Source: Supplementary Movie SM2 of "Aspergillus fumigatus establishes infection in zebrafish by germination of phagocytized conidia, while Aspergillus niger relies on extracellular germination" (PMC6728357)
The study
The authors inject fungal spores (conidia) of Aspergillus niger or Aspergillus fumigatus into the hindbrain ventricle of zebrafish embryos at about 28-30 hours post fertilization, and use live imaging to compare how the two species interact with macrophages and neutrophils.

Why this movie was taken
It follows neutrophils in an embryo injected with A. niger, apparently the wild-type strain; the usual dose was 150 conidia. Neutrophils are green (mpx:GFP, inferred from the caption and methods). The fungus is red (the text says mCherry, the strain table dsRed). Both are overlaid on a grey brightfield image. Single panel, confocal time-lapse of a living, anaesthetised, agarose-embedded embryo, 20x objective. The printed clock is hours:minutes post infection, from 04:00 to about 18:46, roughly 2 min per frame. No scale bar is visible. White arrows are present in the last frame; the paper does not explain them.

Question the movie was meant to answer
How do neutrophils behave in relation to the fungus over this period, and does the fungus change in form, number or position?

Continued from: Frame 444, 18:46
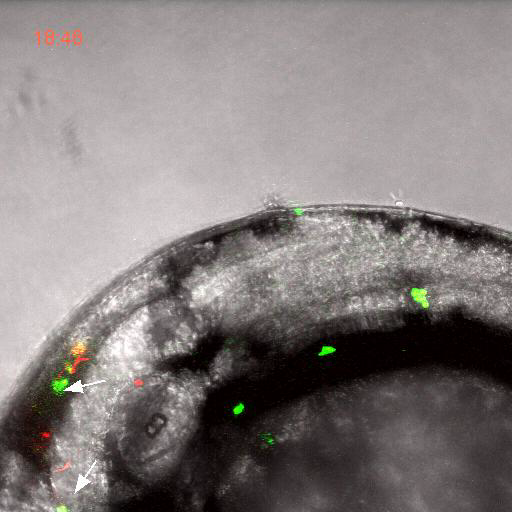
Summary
In this embryo, innate immunity meets *A. niger* conidia without adaptive help: mpx:GFP neutrophils search by crawling, while macrophages are present but unlabelled. At 04:00 the conidia form a packed mass along the hindbrain ventricle with a trail of outlying spores; neutrophils line that trail and already touch the mass, which individuals keep visiting without accumulating. By 07:32 the outlying spores have condensed into three cell-sized clumps and the rear of the main mass has separated; the clumps fuse into one by about 10:16. Neutrophil signal overlaps this fungus persistently from about 08:54, sometimes moving with it, and leaves by about 12:58 apart from brief contacts. The remnants dim, join and almost disappear. A few neutrophils carry compact fungal patches, notably at 12:04-12:34, 13:42-13:56 and 17:58-18:46. The front cluster sends out a hypha by 14:40, branched by 16:00 and beyond the field by about 16:40. The rear cluster sends out a filament from about 16:28 and a second by 18:16. Single neutrophils sit at filament ends by 16:58 and 17:42, while others still patrol the yolk and trunk.

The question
The movie answers most of it. Neutrophils find the fungus early and probe it repeatedly, sometimes for hours, but only a few engage at once and no swarm forms; neutrophils in view fall from about 15-20 early to about five by 14:00-16:00. Fungal form changes from round conidia to branched hyphae at two sites (14:40-18:46). Position changes too: spores are gathered, merged and shifted (07:32-11:52). Visible fungal signal falls to a low near 17:12, then partly recovers by 18:46, but clumping, tissue darkening and depth prevent a count, so killing is not shown. Uptake by neutrophils is likely in a few cells, where the patch travels with the cell or, as at 13:42-13:58, lies inside it and vanishes with it; elsewhere overlap could be stacking. One embryo gives no species comparison.

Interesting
First, the outlying spores condense into cell-sized clumps although neutrophil contacts fluctuate. Unlabelled macrophages probably gather them: in a companion movie, labelled macrophages cover and merge *A. niger* clusters at about 08:00-10:30. In other *Aspergillus* infections, neutrophils also hand conidia to macrophages [PMC6746390]. Confidence is high for the clumping, low for the cause. Adding a macrophage reporter here, or depleting macrophages, would test it.

Second, fungal fate differs by place: hyphae arise from the main mass, whereas the outlying clumps fade without visible hyphae. With *A. fumigatus*, macrophage clusters can hold back germination [PMC6091969], but crowding and depth may matter here. Hyphae are far sparser than in the phagocyte-depleted companion embryo, yet another embryo with phagocytes grew many, so embryos vary. Confidence is moderate for the pattern. A viability reporter with z-stacks, with and without phagocytes, could separate these.

Third, the round fungal spot at the otic vesicle attracts no lasting neutrophil contact and forms no filament throughout. A companion embryo shows a similar early spot in its vesicle, so autofluorescence is possible; it may also lie in another layer, inside a macrophage, or be dormant or dead. Confidence is low. Three-dimensional imaging with spectral checks and macrophage and viability markers would distinguish these.

